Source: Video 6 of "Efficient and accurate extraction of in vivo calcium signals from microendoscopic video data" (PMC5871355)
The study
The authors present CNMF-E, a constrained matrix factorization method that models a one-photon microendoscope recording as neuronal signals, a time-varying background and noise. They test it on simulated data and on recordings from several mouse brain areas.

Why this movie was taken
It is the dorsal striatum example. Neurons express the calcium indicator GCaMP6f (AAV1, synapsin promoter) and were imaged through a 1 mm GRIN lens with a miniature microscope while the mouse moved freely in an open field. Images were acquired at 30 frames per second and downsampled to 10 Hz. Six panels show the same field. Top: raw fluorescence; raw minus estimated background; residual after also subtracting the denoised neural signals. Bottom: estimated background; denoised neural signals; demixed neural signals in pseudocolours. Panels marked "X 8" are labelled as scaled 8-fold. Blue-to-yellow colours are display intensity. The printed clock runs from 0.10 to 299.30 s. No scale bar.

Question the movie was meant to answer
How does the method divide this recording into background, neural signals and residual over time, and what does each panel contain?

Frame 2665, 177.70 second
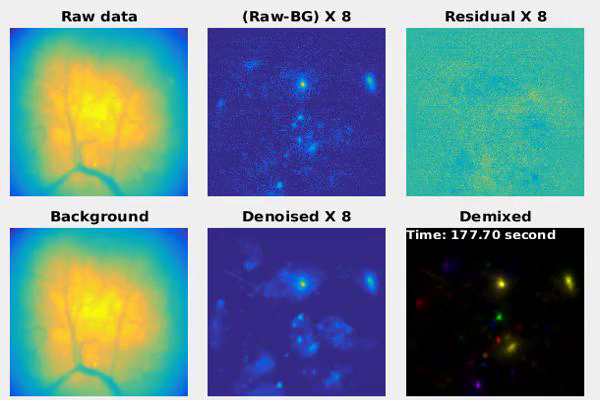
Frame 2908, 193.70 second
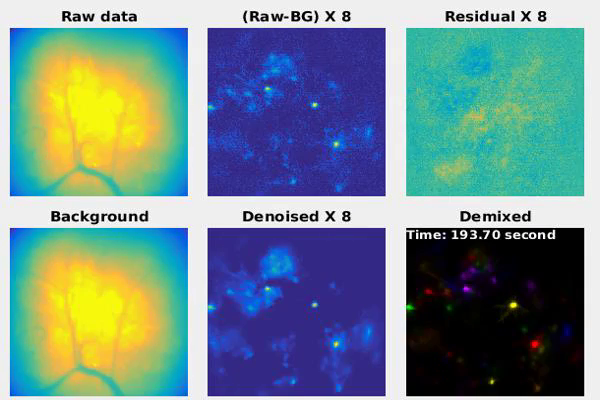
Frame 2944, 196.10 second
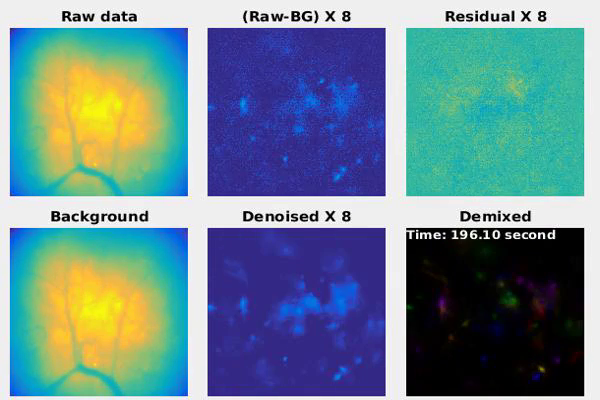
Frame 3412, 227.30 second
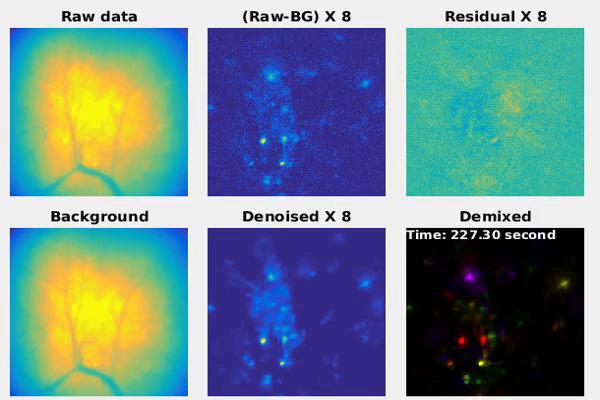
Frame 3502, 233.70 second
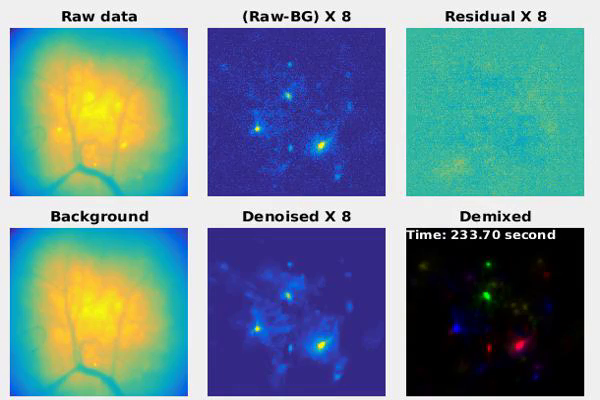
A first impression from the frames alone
A field-wide glow pulse almost without resolved cells, followed by a few upper neurons. Seen: at 204.9 s the background jumps over the whole field while hardly any resolved neuron is bright, and by 205.3 s it has mostly fallen and three upper cells are strong. The pulse at 259.3 s is similarly cell-poor. Inference: local neuropil, deeper cells or cholinergic-interneuron processes can be active without the in-focus somata. With synapsin-driven AAV1, labelled afferent axons are less likely but possible. Other work (PMC6338468) reports field-wide neuropil signals preceding somatic ones in cholinergic interneurons.

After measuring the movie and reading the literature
A field-wide glow with few bright cells
In this mouse striatum recording the blurred background really flashes at 204.9 s while no sharp cell is bright, but over 29 such flashes cells light up mostly together with the glow, and the source paper already plots background pulses during which the one cell it follows is silent.

The first reader saw a field-wide glow at 204.9 s with hardly a bright neuron, then three strong upper cells at 205.3 s. What makes the glow cannot be tested here: there is no calcium-independent channel, cell-type label or behaviour record.

The glow is real. Background in never-saturated pixels rises from 0.515 to 0.571 of the display range and loses about 70% of that within 0.4 s. Raw Video 1, the same recording, shows it too, so CNMF-E did not create it. No denoised soma passes the bright threshold at the peak, and three upper cells then appear. Only 3 of 29 large pulses are so empty.

The sequence is ordinary. Faint blurred spots already increase at 204.9 s. Other cells follow the three for over a second. At least three newly bright cells occur in 173 of 563 sampled frames, and the glow is weakest in the upper field.

I then sorted the pulses as the reader proposed. Recruitment runs from 4 to 23 somata, and one class fits better than two. Newly bright cells are in excess in the pulse frame (3.45 v 2.00) and not significantly in the next (2.41, p = 0.12). Cell-poor pulses bring no more later recruitment than matched frames without a pulse, though those groups are only 4 to 11 pulses.

Some measurements point the other way. Background leads the denoised signal slightly (p = 0.03), which reverses when rises are used, as slow somatic decay would produce. Cell-poor pulses tend to be briefer (p = 0.16) and to differ in map (p = 0.09), and amplitude does not predict soma count. Vessel contrast falls at pulses, so a brief focus change is not excluded; in-plane motion and LED flicker are less likely.

The best reading, an inference, is that processes and deeper cells brighten with population activity and few in-focus somata happened to join this pulse. Cholinergic origin is untested.

The source paper attributes such background to out-of-focus light, neuropil, blood flow and z-drift, and Figure 1D plots background pulses while one soma is flat. Shared surround signals beside nearly uncorrelated somata (PMC11057506) and neuropil preceding cholinergic somata (PMC6338468) are in print. This is one animal sampled at 0.4 s, and adds only a count.

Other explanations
1. Neuropil or cholinergic-interneuron activity that leads somata (first reader). About 8%. For: lag asymmetry, background before denoised signal (0.103, p = 0.03; bright-soma count 0.084, p = 0.05; weaker-soma count 0.076, p = 0.09); the 204.9 s sequence; the non-significant brevity and map trends above. Against: with rises of the denoised signal the asymmetry reverses (-0.217), as slow somatic decay would explain; after cell-poor pulses the rise in cells is not above that after equally cell-poor non-pulse frames (bright somata +1.09 v +0.70, n = 11, p = 0.17; other measures n = 6, p = 0.65 and n = 4, p = 0.43). These matched groups are small. Cholinergic origin is untested.
2. Motion or brief focus change. About 12%. For: normalised vessel contrast drops about 6% at 204.9 s (percentile 3) and correlates -0.59 with pulses; a 1.5-pixel blur control lowers it by only 3%. Added haze or display saturation would do the same, so z-motion is not excluded. Against: no in-plane jump in Video 1 (-0.46,-0.38 to -0.54,-0.30 px; correlation of shift size with pulse 0.08; imposed shift recovered). In Video 6, however, 204.9 s had the largest vertical offset measured (-0.3 px; y-shift v pulse r = -0.30), possibly from saturation.
3. LED or camera gain flicker. About 3%. Against: scaling with baseline explains 42% of the pulse map, with residual -4.6 grey (top) to +3.8 (bottom), and other pulses have other maps. For: vessel and flanks brighten almost equally in proportion (16.3% v 15.6%), which is not diagnostic.
4. CNMF-E moving somatic signal into background. About 2% as sole cause: the pulse is in raw Video 1, where by eye the three cells are absent at 204.9 s and visible at 205.4 s.

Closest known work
Nearest, opened: PMC11057506 (2024; passages). Freely moving mice, sparse non-cholinergic striatal neurons; surround signals correlate 0.96 with one another and somata 0.023, with different kinetics (Fig 5-1), attributed to neuropil and out-of-focus somata. Same: shared bulk signal dissociated from somata. Differs: sparse label; averages, not single field-wide pulses.
Opened: PMC6338468 (Rehani 2019; passages). Field-wide neuropil bursts in cholinergic interneurons; somatic events preceded by a neuropil rise beginning 2 s earlier. Differs: cholinergic-only GCaMP6s, a lag of seconds.
Source PMC5871355, opened. Legaria et al. (striatal photometry mainly non-somatic), cited in PMC11057506; PMC10152879 could not be opened.
Left as new: only the count that 3 of 29 large pulses in one recording had no bright in-focus soma.

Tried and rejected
Frame duplication: 563 of 563 sampled frames distinct. Saturation: never-saturated pixels track the full background at 0.999. In-plane shift with imposed-shift control. LED-scaling fit. Matched controls and circular-shift nulls. Two-class mixture, rise and decay, and map permutation: no significant split. Raw soma count in Video 1 found few or no spots in any frame at higher thresholds, so it is not evidence. Opened folders did not match video numbers; Videos 7, 9 and 11 assigned by request order, and read from the green channel as a rough proxy.

